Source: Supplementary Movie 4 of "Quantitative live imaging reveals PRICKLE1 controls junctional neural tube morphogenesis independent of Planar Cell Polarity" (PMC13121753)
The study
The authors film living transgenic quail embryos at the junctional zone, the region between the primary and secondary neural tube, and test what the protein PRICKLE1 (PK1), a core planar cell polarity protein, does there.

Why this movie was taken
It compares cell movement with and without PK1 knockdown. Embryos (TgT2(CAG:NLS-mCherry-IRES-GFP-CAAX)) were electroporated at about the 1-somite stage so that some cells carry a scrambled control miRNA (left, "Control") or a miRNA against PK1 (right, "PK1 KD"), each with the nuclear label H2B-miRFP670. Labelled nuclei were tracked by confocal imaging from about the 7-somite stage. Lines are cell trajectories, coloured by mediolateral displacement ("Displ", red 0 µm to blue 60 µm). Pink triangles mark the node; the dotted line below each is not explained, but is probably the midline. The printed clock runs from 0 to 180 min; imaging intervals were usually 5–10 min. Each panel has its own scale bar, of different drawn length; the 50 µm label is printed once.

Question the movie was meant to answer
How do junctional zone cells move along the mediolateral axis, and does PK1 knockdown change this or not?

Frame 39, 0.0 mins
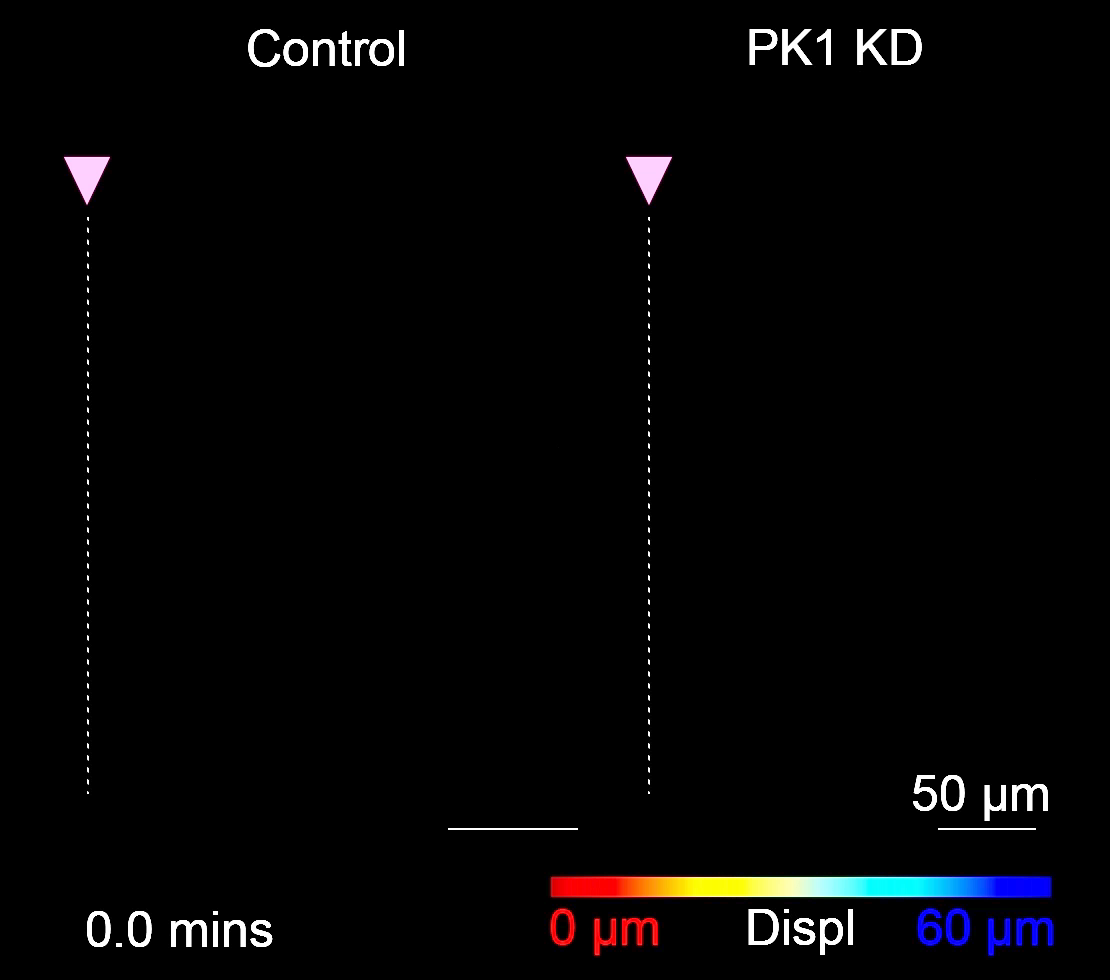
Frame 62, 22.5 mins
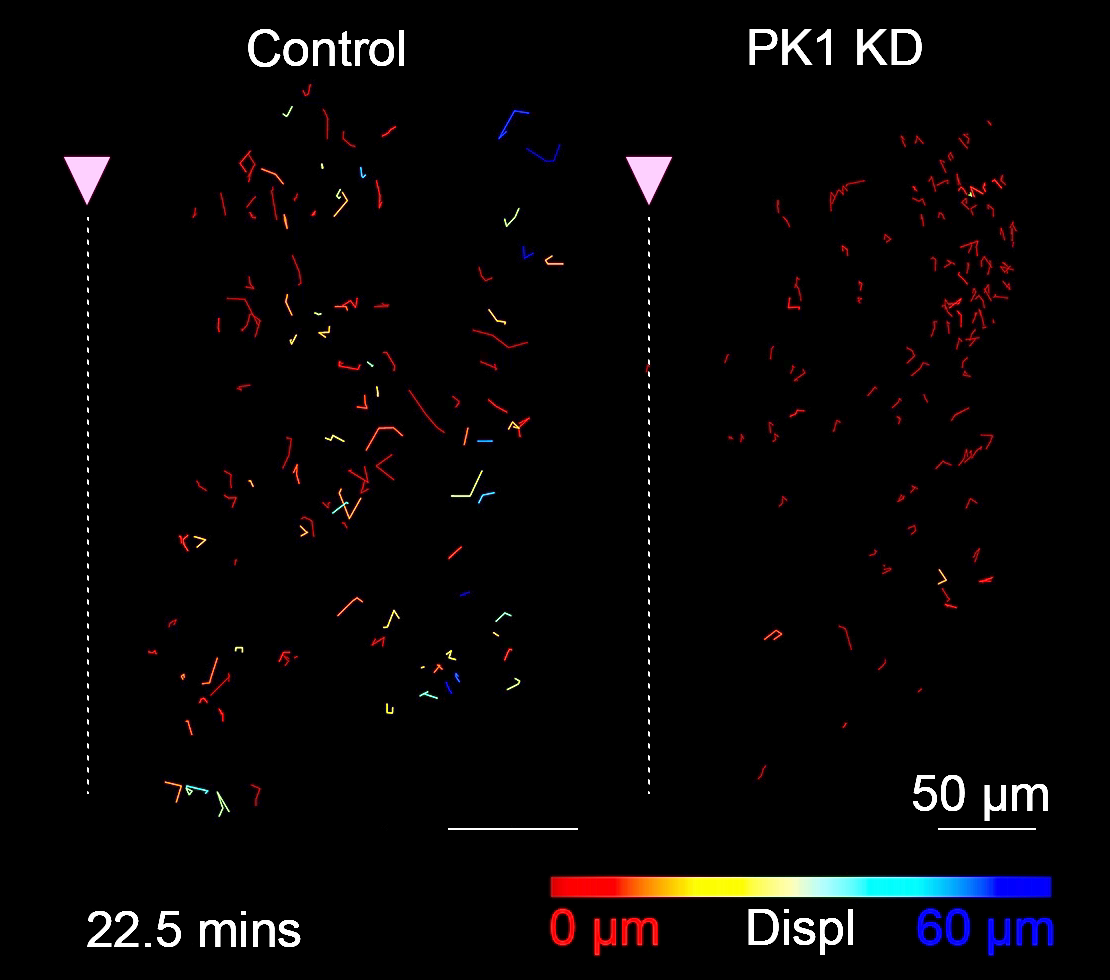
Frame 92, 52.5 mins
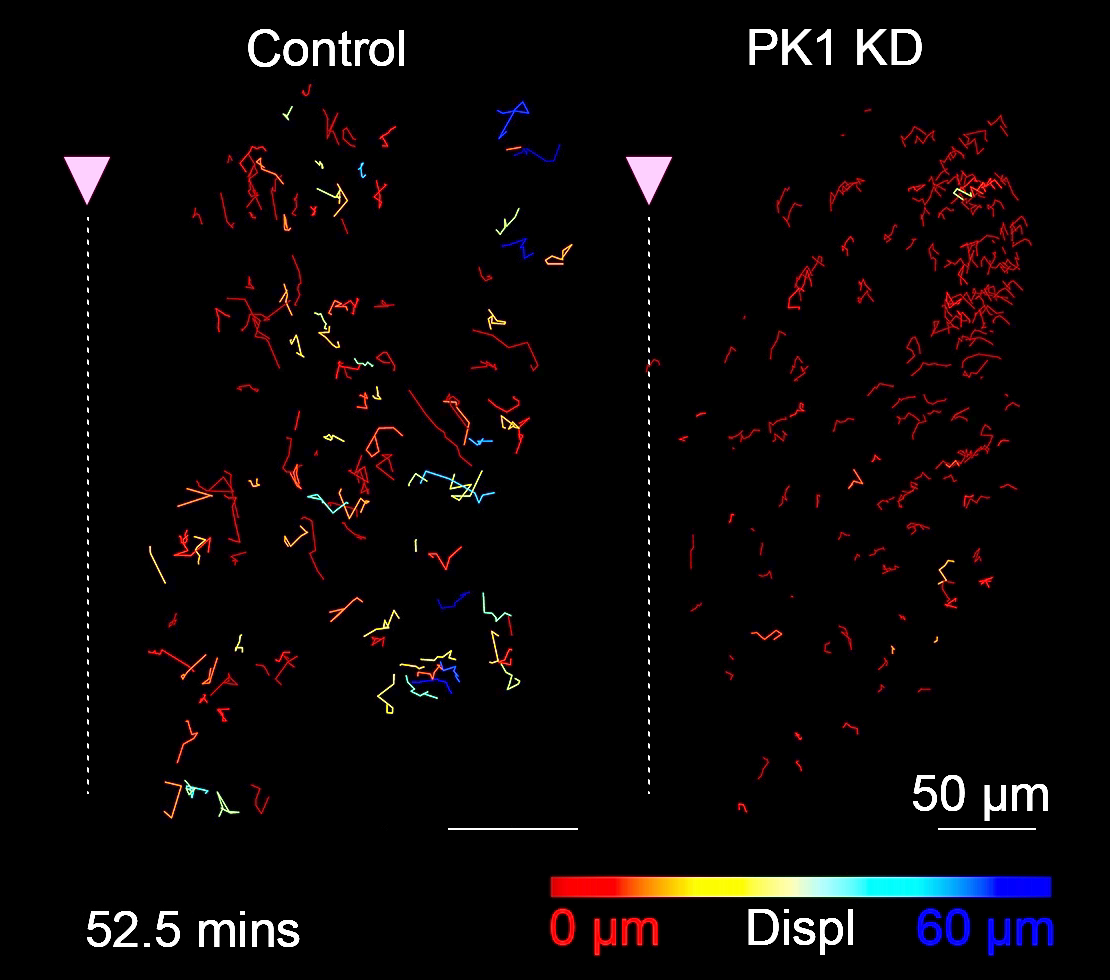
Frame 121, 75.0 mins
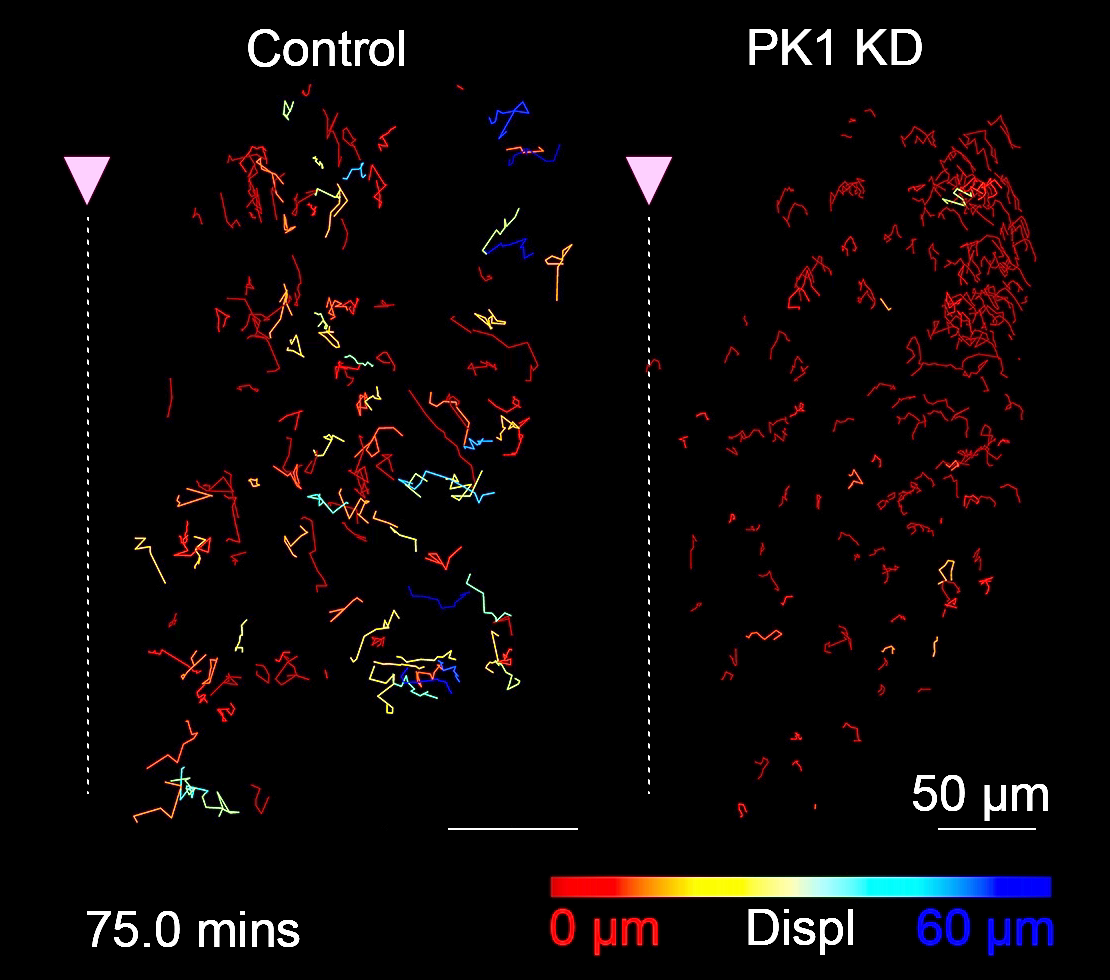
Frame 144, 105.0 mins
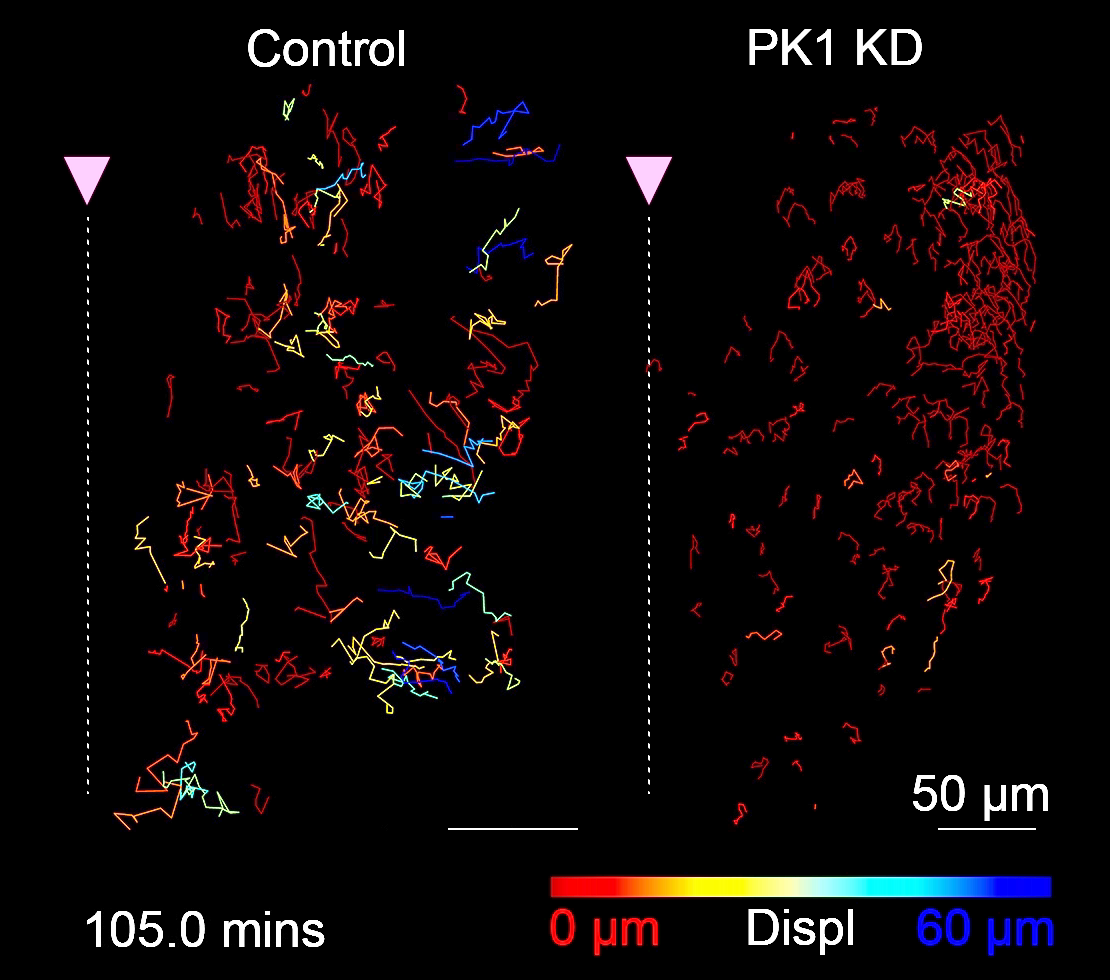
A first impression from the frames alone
Knockdown cells turn together from lateral to tailward, with a larger tailward shift at the outer edge. Seen: many separate knockdown paths bend into similar arcs at about the same time. They run laterally at 22.5-52.5 min and tailward from about 60 to 105 min. Earlier measurement gave about 9 µm of tailward shift at the outer edge and about 5 µm near the midline. Inference: pure translation would give equal shifts everywhere, so this gradient suggests rotation of the specimen, shear along the fold margin, or recoil and then caudal pulling of folds that have not converged. If it is tissue movement, PRICKLE1 loss may unmask a bulk flow that convergence normally balances. If it is rotation, the low medial displacement values are partly biased.

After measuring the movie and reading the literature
Whole field shifts and slightly rotates in knockdown movie
In the one filmed PRICKLE1-knockdown embryo nearly all tracked cells move in step and turn tailward after about 45 minutes, and a shared shift plus a rotation of two to three degrees describes most of this common motion, so it is more likely movement of the whole embryo or imperfect image alignment than a new cell behaviour.

Cells of the junctional zone normally slide toward the midline as the last open stretch of neural plate narrows; in the wild-type movie they do so steadily and in alignment. The first reader noticed that in the PRICKLE1-knockdown embryo many paths bend together, lateral first and then tailward, most at the outer edge.

The decisive test cannot be run: this movie shows only tracks on one side of one knockdown embryo, without somites, unlabelled cells or the other side. Cause is therefore inferred.

The bend itself is real. I measured each newly drawn piece of track, with synthetic movies as checks. Knockdown steps are aligned in 12 of 13 intervals, and at 60-105 min 311 of 352 pieces point tailward. The shift is about 16 um at the outer edge and 7 um near the midline, inflated because the shortest steps are lost. The gradient lies in the outer tissue; inside 135 um it is not measurable. One correction: before 60 min the cells also zigzag headward and tailward, medial and lateral cells agreeing in direction in 12 of 13 intervals.

This simultaneity favours motion of the whole field. After removing one translation and one rotation per interval, neighbouring knockdown cells share almost nothing (0.60 to 0.07 early, 0.53 to 0.00 late), whereas controls keep about 0.1, so local flow was detectable. The late gradient fits about 2.6 degrees of rotation; shear is 0.27 +/- 0.15. Tissue in Movie S8 makes similar common, reversing steps in one knockdown and one control embryo. Movie S3 shows tailward plate motion relative to somites in both, roughly measured.

Several results go against a purely rigid reading. Rotation improves prediction in 9 of 13 intervals and strain in 6 of 13. An early outward stretch is 0.54 +/- 0.17. The head-tail gradient of sideways motion is weaker than pure rotation demands. A few near-midline cells go headward late (n 17). The S6 comparison gave no support.

The paper corrected drift with an unspecified Imaris reference and reports no turn. Its pooled knockdown directions lean anterior, so a general tailward flow is not supported. Drift or registration is my main reading, about 65%; ordinary elongation in the imaging frame is next. A modest caution remains: the shared lateral shift at 30-67.5 min sums to several micrometres and may lower medial displacements in this embryo, without overturning the paper's three-embryo comparison, which I could not re-measure.

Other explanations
1. Ordinary axis elongation relative to the chosen reference, any genotype (about 18%). For: S3 plate moves tailward relative to somites in 1 of 1 control (about 80 um in 2 h) and 1 of 1 KD embryo (about 100 um); rough, 30-min steps. Against: does not predict the early reversals.

2. Shear along the fold margin, in tissue (about 10%). For: gradient sits in the outer part only; dv/dx exceeds -du/dy by about 2 SE; headward near-midline cells late (n 17). Against: shear 0.27 +/- 0.15; at 60-105 min strain predicts worse than rigid (39% versus 41%).

3. Outward recoil of unconverged folds, then caudal pulling, or a flow unmasked by PK1 loss (about 5%). For: early lateral motion grows laterally, du/dx 0.89 +/- 0.27, stretch 0.54 +/- 0.17. Against: same zigzag everywhere; Fig. 2e pooled KD directions (3 embryos, weighted) are heaviest anteriorly while this embryo's step means sum to 17.5 um tailward, so tailward flow is not shown to be general.

4. Line-drawing or detection artefact (about 2%): rejected by synthetic tests.

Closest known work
PMC13121753 (source, opened): same movie; reports reduced convergence, not the common turn. PMC5897727 (opened, passages): nearest biological parallel; failed caudal neuropore closure with eversion in Vangl2-disrupted mouse, and lateral fold recoil after ablation. Same: unclosed folds under tension. Differs: mouse, widening after ablation, no time-locked turn of tracks. PMC11466625 (opened, passages): chick axis-elongation mechanics; neural tissue is extended passively with its neighbours and inter-tissue shear is named as open; no PK1 and no such turn. PMC11355451 (search abstract only): residual drift and jitter in time-lapse alignment, a generic parallel. PMC6340703 (search abstract only): embryo rotation complicating tracking in mouse preimplantation embryos. What is left as new: only the description of the common turn in this one movie.

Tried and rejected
Full strain model: beats rigid in 6 of 13 intervals, no consistent gain. Gradient as detection bias: rejected by simulation. Gradient from short pieces: survives dropping pieces under 2.5 um (0.91 +/- 0.27, n 291). Contralateral test with S6: left-right dx r -0.27, right versus S4 -0.16, left versus S4 0.39; gives no support for shared translation, but embryo identity is unknown and pieces few. Coherence as a KD feature: rejected, wild-type S2 has R 0.49-0.83. S3 somite reference: only rough.

